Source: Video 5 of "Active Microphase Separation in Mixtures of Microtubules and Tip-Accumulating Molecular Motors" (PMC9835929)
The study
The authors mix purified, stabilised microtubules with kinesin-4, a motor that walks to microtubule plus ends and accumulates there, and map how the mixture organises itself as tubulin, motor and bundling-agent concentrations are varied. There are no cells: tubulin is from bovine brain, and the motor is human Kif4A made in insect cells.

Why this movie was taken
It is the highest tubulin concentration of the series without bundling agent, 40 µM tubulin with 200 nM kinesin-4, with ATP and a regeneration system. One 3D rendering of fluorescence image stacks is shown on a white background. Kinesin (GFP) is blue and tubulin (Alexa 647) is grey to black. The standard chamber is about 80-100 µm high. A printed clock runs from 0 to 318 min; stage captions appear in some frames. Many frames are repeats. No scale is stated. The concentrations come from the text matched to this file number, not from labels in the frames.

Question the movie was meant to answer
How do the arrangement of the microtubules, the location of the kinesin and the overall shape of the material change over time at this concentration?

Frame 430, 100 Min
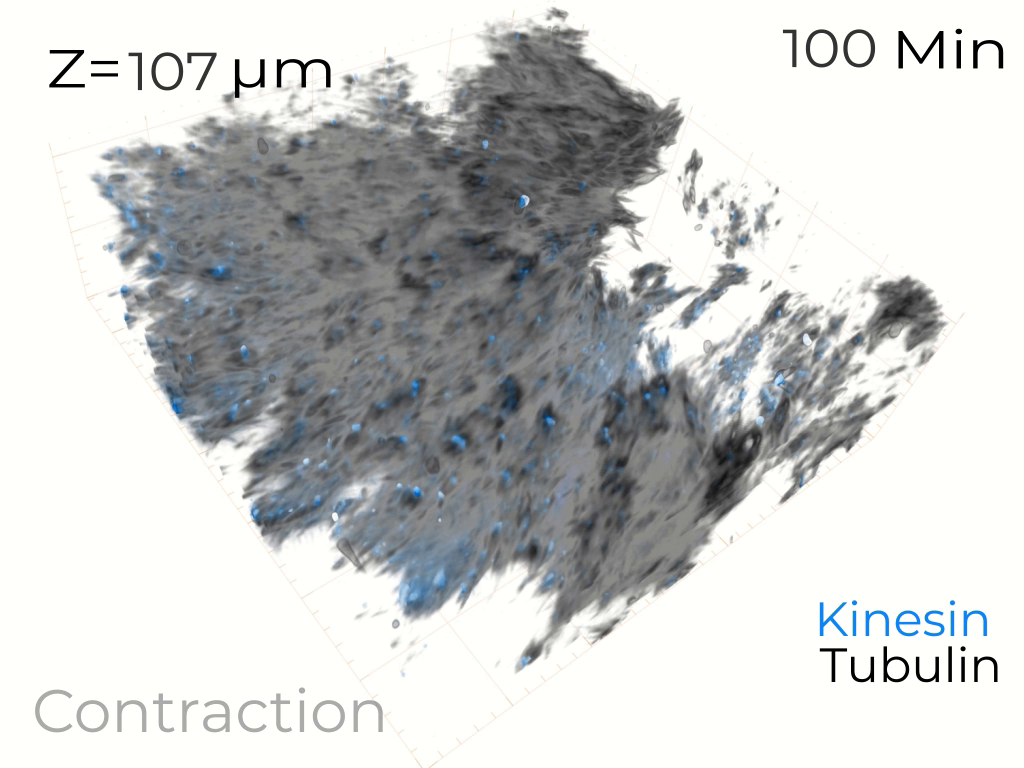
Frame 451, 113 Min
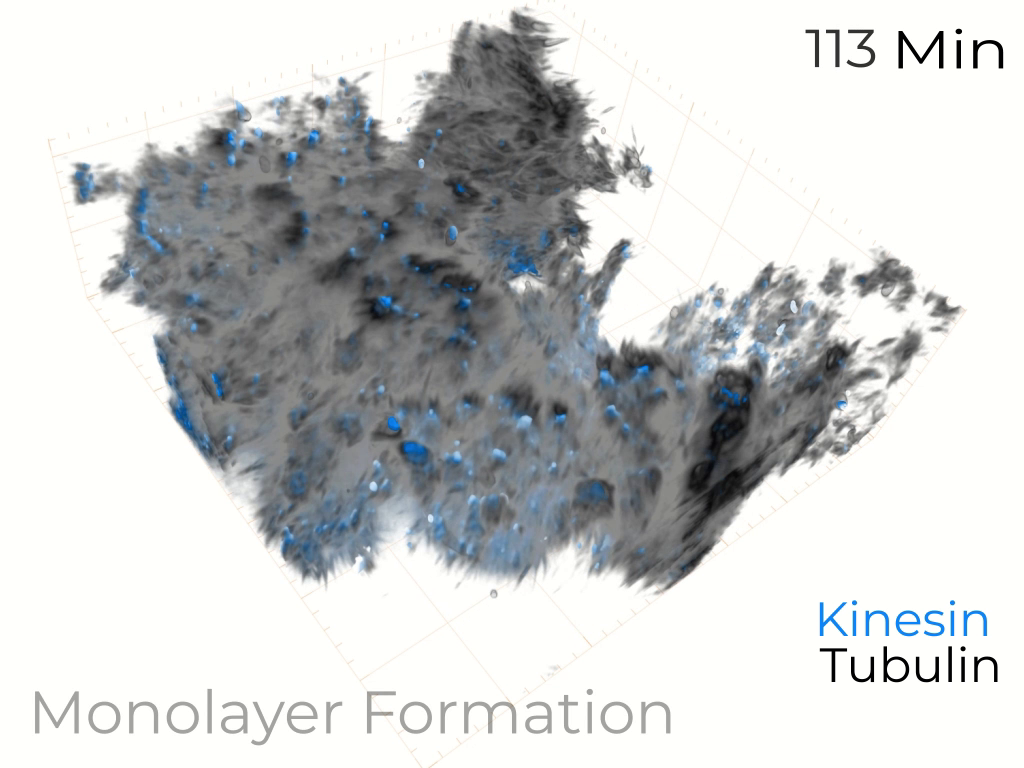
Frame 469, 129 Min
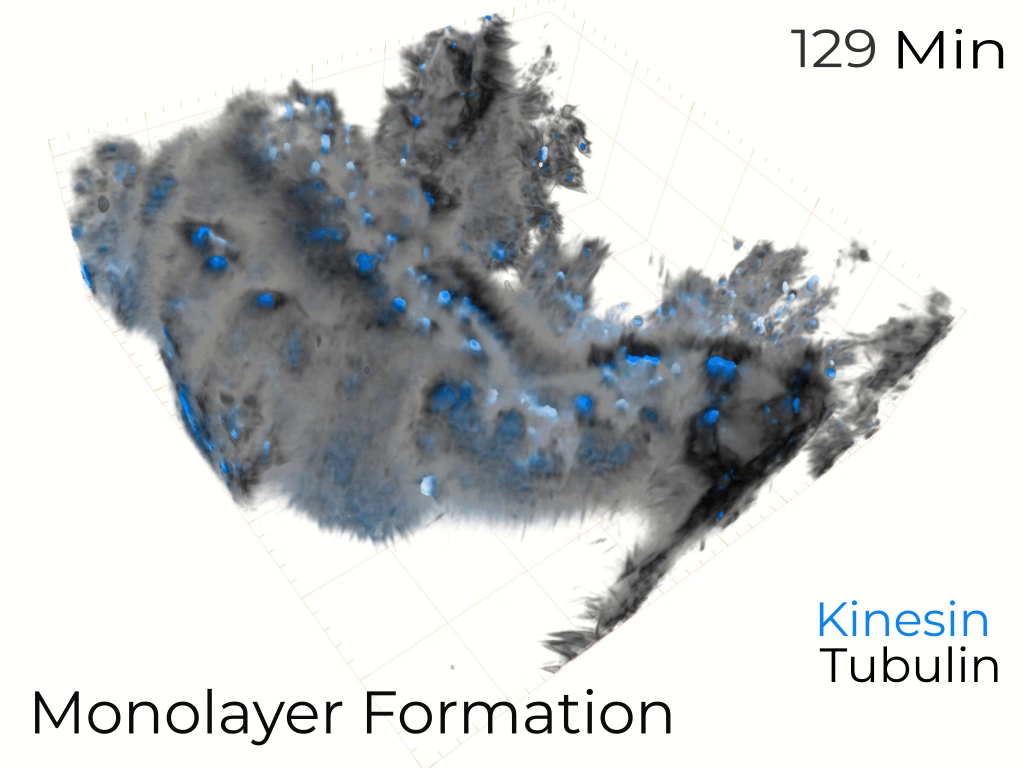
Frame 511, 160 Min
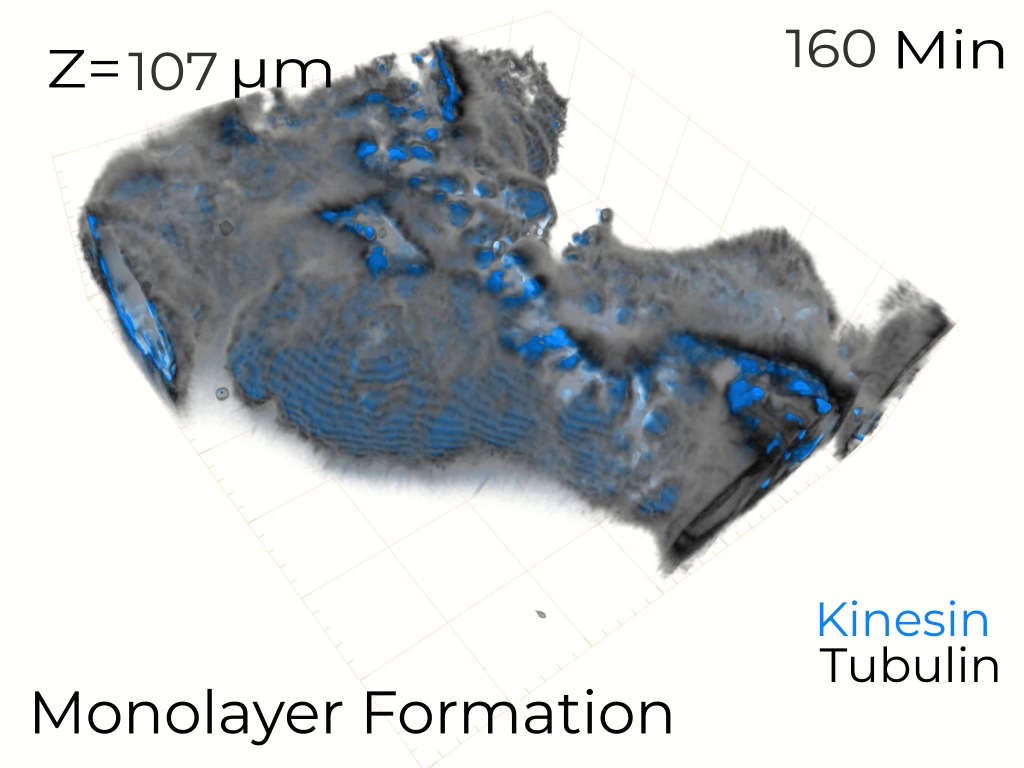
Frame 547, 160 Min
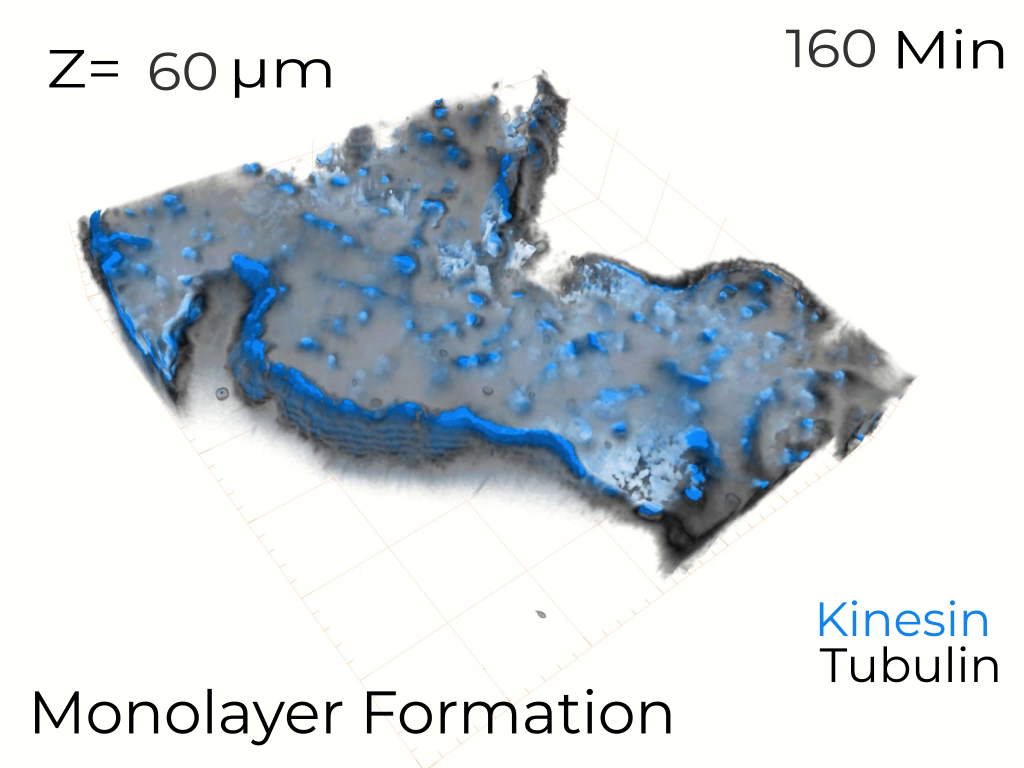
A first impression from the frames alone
The surface switches from lying bundles to a smooth standing fringe within about 15-20 min, and the main body switches first. Seen: at 108-113 min the surface is still rough, with streaky bundles and pointed margins. By 129-137 min the main body is smooth and velvety, with filaments standing outward along its margin. The far lobe and notch fragments are still spiky at 137 min and smoother by 160 min. Notes described edge smoothing, but not this near-synchronous change in filament orientation with a regional lag. Inference: the filament layer flips from tangential to perpendicular anchoring once plus-end clusters join into a sheet, like an anchoring transition. It may need a critical cluster size or motor density, so motor-poor or detached pieces would convert later. Polarity is not labelled.

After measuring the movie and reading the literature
Filament bundles give way to an outward fringe
In one recorded sample, the streaky surface of a contracting microtubule clump became smooth patch by patch over about half an hour, as a coat of outward-pointing filaments formed, while one outlying lobe stayed rough; the paper already describes the main change.

The two tests that the first reader's idea most needs, filament angle to the surface normal and a series of motor concentrations, cannot be run here: the movie is one rendering of one sample, and my margin-angle score failed. What can be measured is the loss of streaky texture.

Kinesin-4 walks to microtubule plus ends and stays there, so a contracting mass should end with plus ends gathered and filaments pointing away. The visible change fits this. At 105-112 min the mass is streaked and ragged; by 132-137 min most of the main body is smooth with a fringe. In 60-pixel tiles, 33 of 37 main-body tiles smoothed, half of the drop falling between 110 and 140 min, median 122. In 25 of 33 the fall took 20 min or less, so the reader's local timescale is fair. But half-times spread over 30 min and 8 tiles took 22-33 min. 'Near-synchronous' is therefore too strong, and alignment was already falling before 108 min.

The regional lag is mixed. The far lobe had 0 of 7 tiles smooth, although perspective and the field edge weaken this. Four of 5 fragment tiles smoothed at 115-123 min, no later than the main body, which goes against the claim. The fragments' outline did stay rough longer, 1.20 at 132 min against 1.07-1.09 for the main body.

The switch is not just rendering: background is steady, and separate sections in the paper show streaks at 120 min and a fringed main body at 140 min.

A sharp anchoring flip is not shown. In Video 4, 10 uM tubulin, planar alignment falls gradually from 0.68 at 95 min to 0.13 at 146. In favour of a flip, 9 of 33 tiles fell within 7 min. Visible surface kinesin in the main centre rises at about 140-145 min, after smoothing, though tubulin may hide it. Motor shortage is undecided: deep cuts show less blue in lobe and fragments, but fragment surfaces are blue and Fig. 6(a) shows a cluster-rich piece, probably the lobe, without a sheet. Compaction or history is my guess for the lobe, untested.

The source paper reports a kinesin monolayer with microtubules along the normal, and at 10 uM it plots the fall in order. Fig. 9 sketches layer formation. Fig. 6(a) shows the lagging pieces, without comment in the text read. What is left is a small timing detail from one sample.

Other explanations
1. Sharp anchoring-like flip after clusters join into a sheet (about 15%). For: 9 of 33 tiles fall within 7 min. Against: 8 of 33 take 22-33 min; Video 4 declines over about 50 min; surface kinesin in the main-centre box stays at 0.05-0.07 until about 135 min and reaches 0.33 only at about 145, after smoothing, though tubulin may hide kinesin. The needed angle test cannot be run on a rendering.

2. Motor shortage delays outlying pieces (about 15%). For: at 100 min, Z about 12-14 um, blue fraction 0.37 main, 0.06 lobe, 0.08 right fragments. Against: fragments are low in that cut but 4 of 5 tiles smooth on time; their surface is as blue as the main body (0.06-0.13); in Fig. 6(a) at 140 min the upper-left piece, which I take to be the lobe, is full of kinesin clusters but has no sheet. Rendered blue depends on occlusion and cut depth. No motor series was available.

3. Rendering or display change (under 10% for the main switch). Background stays 254; body grey mode drifts 128 to 88; blue terraces after 140 min look like slice steps. Separate sections show the change.

4. Perspective and field edge make the lobe look rough (about 20% as a full account of the lobe's lag). It is further from the viewer and at the edge of the imaged box; but Fig. 6(a) at 140 min also shows an unfringed piece there.

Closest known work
Nearest, opened: PMC9835929 (source). Same switch, same field, and the order parameter over time at 10 uM. Left over as new: only the unremarked patch-by-patch timing and the slow lobe, in one sample.
PMC6198040 (opened, passages): nematic versus aster organisation with kinesin-5 and kinesin-14, gradual transitions across composition. Same nematic-to-polar theme; no condensate surface, and not a time course of one.
PMC9658472 (opened, passages): simulated planar-to-perpendicular anchoring with amphiphile coverage, continuous in nematic, discontinuous in smectic. Analogy only; no motors or microtubules.
PMC6616649 (search opening only): PRC1 plus KIF4A midzone bundles. Same motor, different structure.

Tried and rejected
Filament-to-margin angle: inconsistent even where a fringe is visible. Coherence after about 142 min: dominated by blue terraces. First Video 4 boxes seemed to show a sharp fall at 135-143 min; the top box included the printed label, and finer boxes show a gradual fall plus a display jump at frame 175. Video 6: too coarse. Kinesin fraction in Z-cuts: conflicts with surface views and Fig. 6(a). General lag of fragments: supported by outline roughness and the larger box but contradicted by tiles, so dropped as a firm claim. Searches on anchoring transitions and tip-accumulating motors found no report of the lag.

